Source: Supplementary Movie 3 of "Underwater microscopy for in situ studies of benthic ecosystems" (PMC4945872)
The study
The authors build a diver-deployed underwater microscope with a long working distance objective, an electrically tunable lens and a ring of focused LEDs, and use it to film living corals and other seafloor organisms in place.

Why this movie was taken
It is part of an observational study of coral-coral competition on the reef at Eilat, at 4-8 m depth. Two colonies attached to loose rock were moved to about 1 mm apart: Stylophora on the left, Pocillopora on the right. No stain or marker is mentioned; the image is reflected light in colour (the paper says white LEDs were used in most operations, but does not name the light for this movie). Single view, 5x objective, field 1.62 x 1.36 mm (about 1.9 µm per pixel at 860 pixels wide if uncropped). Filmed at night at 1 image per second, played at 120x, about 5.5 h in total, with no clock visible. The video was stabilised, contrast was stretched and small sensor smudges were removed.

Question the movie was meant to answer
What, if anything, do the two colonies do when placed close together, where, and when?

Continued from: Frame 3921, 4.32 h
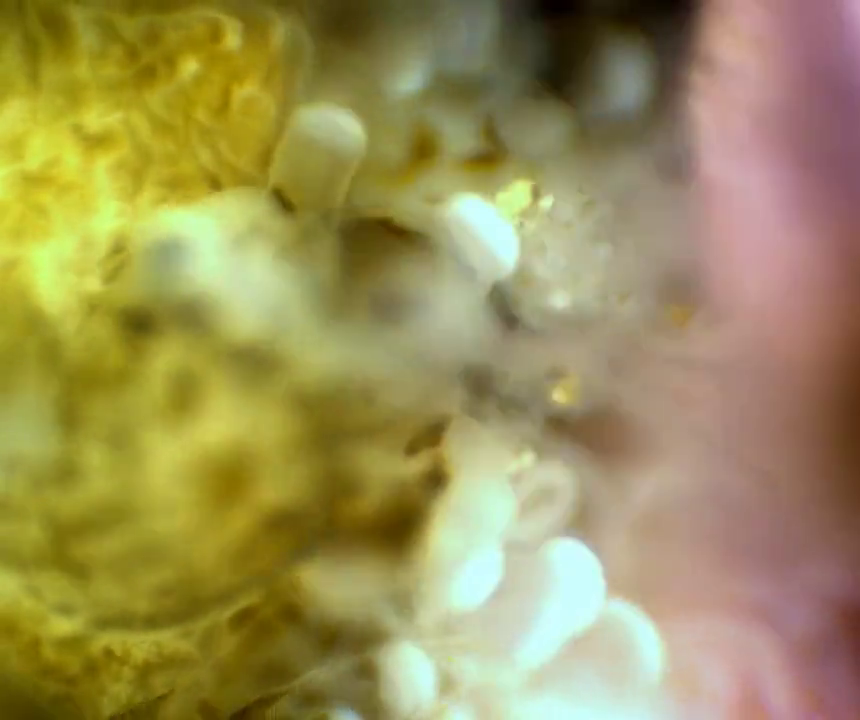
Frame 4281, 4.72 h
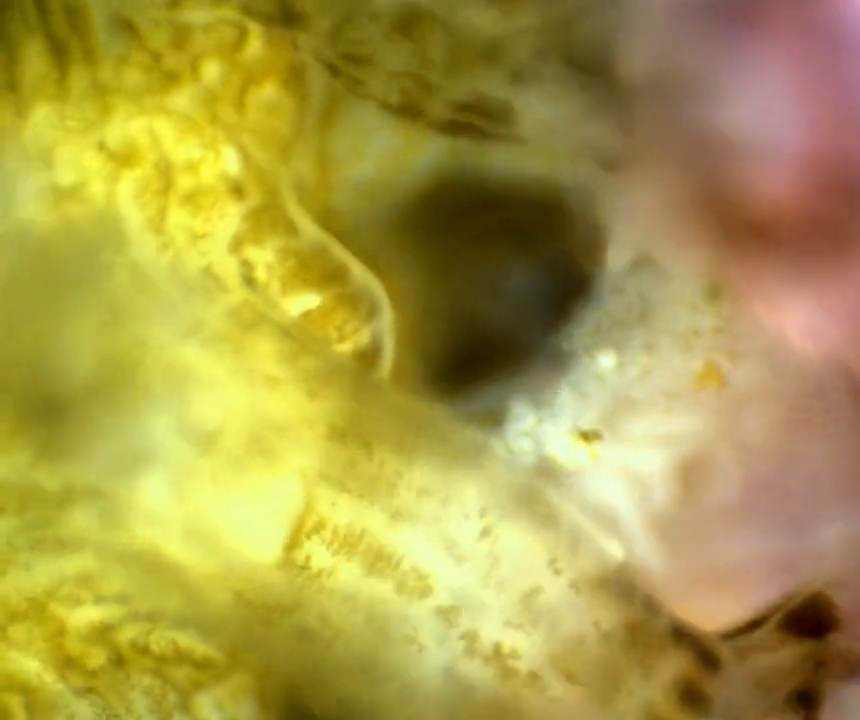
The Stylophora polyp has made another full recoil and then a long, sustained reach, while the extruded material outlasts the cycle. By 4.45 h the polyp was drawn down onto its colony, its dark patches packed along a smooth, intact-looking margin. Leaning out by 4.52 h, it spanned most of the gap by 4.59 h and has since held that reach, its rim bending along Pocillopora. Brown granules, probably clustered algae in the gastrodermis, now show sparsely through its stretched wall, as expected when trapped water inflates it. A deeper polyp also appears extended.

The recoil uncovered a large coiled mass and a closed loop about 0.2 mm wide, of cord about 50 µm thick. The loop lies free of any tentacle, which favours filament over the end-on tentacle I considered at 4.32 h. A dark speck stays with the mass through the new reach, so it is cohesive, probably filament bound in mucus. Pale strands now fan from it beside the column toward Pocillopora, as if under tension. Their attachment and any digestion remain unproven.

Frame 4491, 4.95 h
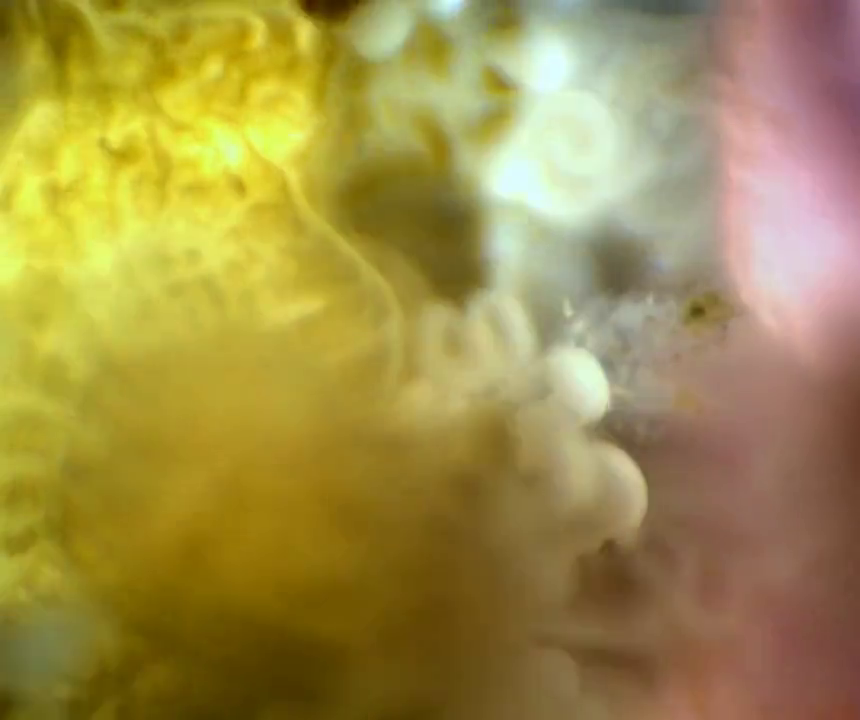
The Stylophora attack, if it is one, now involves a second polyp as well as the main one, whose long reach has just ended. The main polyp briefly tilted its oral end at 4.76 h, showing its ring of dark wedges, then stretched again until about 4.91 h. By 4.95 h it had recoiled, its body a squat, out-of-focus mass with swollen tentacle tips. Meanwhile the deeper polyp leaned across by 4.79 h, its rim wedges close to Pocillopora. Each polyp thus appears to pump and contract on its own schedule.

Smooth, looped cord now lies in the gap: a hairpin about 50 µm thick beside Pocillopora at 4.91 h, then a spiral there and close-set loops by the Stylophora margin. These are probably mesenterial filaments, although curled tentacles could look similar. Granular material stayed near Pocillopora as the main polyp withdrew, so at least some is no longer carried by its column.

A large brown area on Pocillopora appeared at 4.87 h and had faded by 4.91 h, again favouring movement or focus over tissue loss. Digestion remains unproven.

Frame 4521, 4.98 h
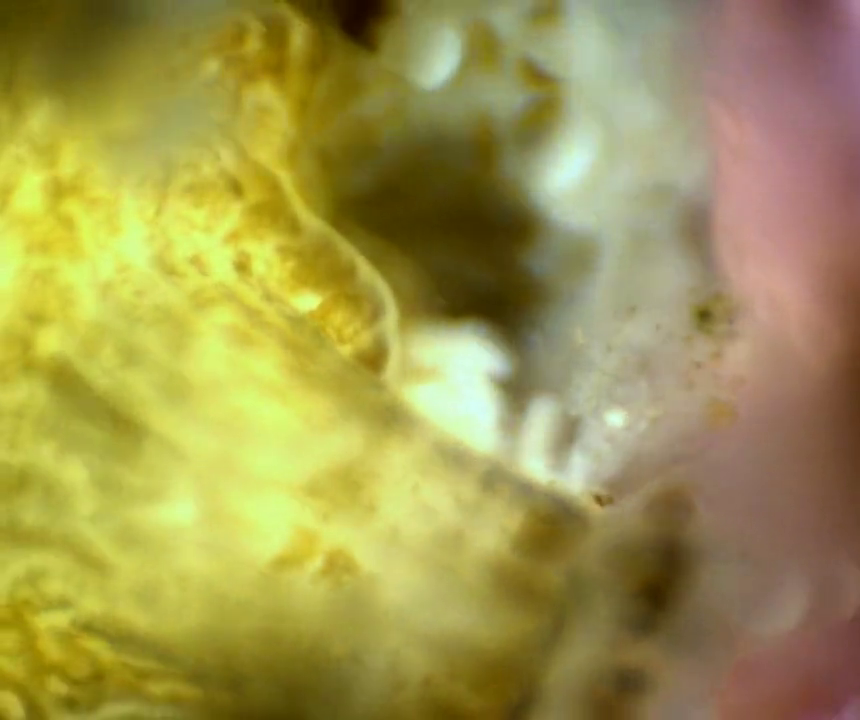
The main Stylophora polyp has launched another reach within about two minutes of its recoil, so its muscles and water pressure still cycle quickly after nearly five hours. At 4.96 h its wall was still puckered into rows of dark patches. By 4.97 h these had smoothed into lengthwise bands with sparse brown clusters, as expected when trapped water unfolds and stretches alga-bearing tissue. The rim advanced about 0.3 mm in that step, then roughly 0.1 mm more, bringing its brown wedges beside Pocillopora and its tentacles over it in projection.

The looped material by the Stylophora margin stayed outside the advancing column, now a bright lobed mass beside a narrow loop. The brown-specked granules also held their place beside Pocillopora, so they are probably stuck there rather than carried by the polyp. The deeper polyp's wedges remain visible, but the nearby spiral had gone by 4.96 h, so it may have been a curling tentacle rather than the filament I favoured. Digestion remains unproven.

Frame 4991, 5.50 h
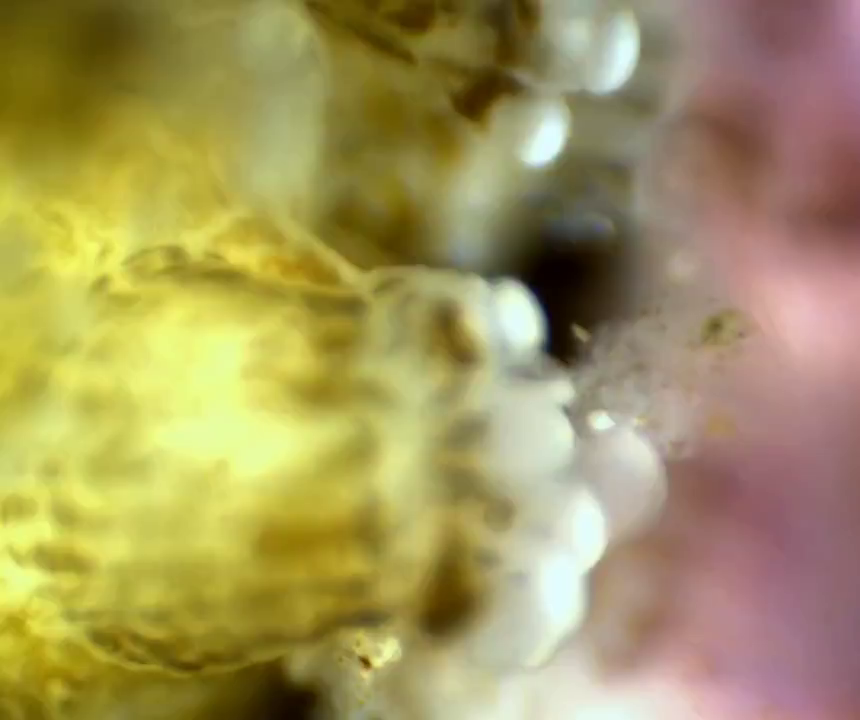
The main Stylophora polyp ends the film in recoil: after a long reach it drew back about 0.4 mm in under a minute, between 5.49 and 5.50 h. That reach was not unbroken. Around 5.16 to 5.21 h the rim drew partway in, with the wall puckered into dark patches and short, swollen tentacles, before the column smoothed and stretched again by 5.24 h. Its column is now short and barrel-shaped, with a creased outline and tentacles swollen into pale bulbs, as expected when retractor muscles shorten a still partly water-filled body. The deeper polyp stays extended, so the two still act out of step.

The bright lobed mass had left view by 5.07 h. Smooth, curled cord appeared beside the column at 5.34 to 5.35 h, probably mesenterial filament and still present after more than five hours. A granular web spanned from the column to Pocillopora at 5.16 to 5.33 h, and part remains beside Pocillopora after the recoil, so it is probably adherent mucus, perhaps with spent filament. A similar dark-specked clump ends beneath the shortened column, perhaps dragged back with it.

Over 5.5 h, Stylophora repeatedly reached out and probably deployed gut filaments. Pocillopora withdrew its long tentacles early and made no clear counterattack, and digestion remains unproven.

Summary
Coral polyps move as water-filled sacs: circular muscle squeezes the trapped water to lengthen them, and longitudinal muscle in the mesenteries pulls them back (muscle layout described in a sea anemone, PMC4088927). Here a Stylophora polyp probably used this to reach a neighbour. At 0.00 h it was contracted while Pocillopora's tentacles extended into the gap. Stylophora's tentacles were out by 0.04 h, and pale strands entered the gap from about 0.35 h. As the strands crossed, Pocillopora's long tentacles and most of the brown tissue behind them left view (0.41 to 0.51 h), probably by contraction. Stylophora's column first leaned out at 0.38 to 0.46 h. From 1.04 h it stretched across in long reaches and recoiled at least a dozen times before the end, sometimes moving about half a millimetre within minutes. A deeper polyp also extended, on its own schedule. Looped cords, probably mesenterial filaments from the gut, appeared repeatedly (0.53, 1.81, 2.04 to 2.22, 2.64, 4.06 and 5.35 h), later with granular material that was probably mucus. Some bridged to Pocillopora, but the bridge of 3.56 h was gone by 3.63 h. The main polyp ended in recoil at 5.50 h.

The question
The movie answers partly. Stylophora responded actively: tentacles expanded within minutes, strands appeared by 0.35 h, and at least two polyps extended into the gap, the main one in long repeated cycles from 1.04 to 5.50 h. Pocillopora drew back as the strands reached it; its tentacles later reappeared only partly, and its brown tissue came and went. The frames at 0.00 and 1.76 h show the change from contracted to reaching polyp; 2.04 to 2.20 h and 2.64 to 2.78 h show the clearest cords, the later set running from among the main polyp's tentacles; 4.32 and 5.50 h show continued cycling. Pocillopora made no clear counterattack, although the hooked cord at 3.48 h could be its own. Mesenterial filaments are a known weapon when corals touch (PMC7430897), but contact, stinging, digestion and tissue loss remain unproven here because depth and focus are limited. Reaching alone is not proof of aggression: in the paper's night movie of Stylophora with no rival mentioned, polyps also bend, stretch and touch neighbours within minutes. No comparable cord tangles were seen in the frames sampled from it, so the cords are the more telling response. Feeding, or a reaction to light or handling, cannot be excluded.

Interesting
1. Neighbouring Stylophora polyps cycled out of step (4.95 and 5.50 h). Each may control its own contractions while a colony signal or shared cue recruits them. The asynchrony is fairly sure; the control is a guess. Track many polyps, alone and beside Pocillopora, then cut the tissue connecting them.

2. Cords often became visible as the main polyp recoiled (1.48, 1.81, 2.04, 2.63 and 4.06 h). Recoil might pressurise the gut and expel filaments, or merely uncover them. Confidence is low: a bright mass already lay in the gap before the column covered it near 1.15 h, and strands also appeared during extension. Side-view imaging of filament exit, with contraction blocked by a muscle relaxant, would separate these.

3. Granular material with brown or yellow specks persisted between the colonies (3.48 and 4.32 h), and part stayed beside Pocillopora at 5.50 h. It might hold expelled algae, digested neighbour tissue or trapped debris. Persistence is moderately sure; composition is unknown. Sample it for chlorophyll fluorescence, nematocyst types, digestive enzymes and species-specific DNA.

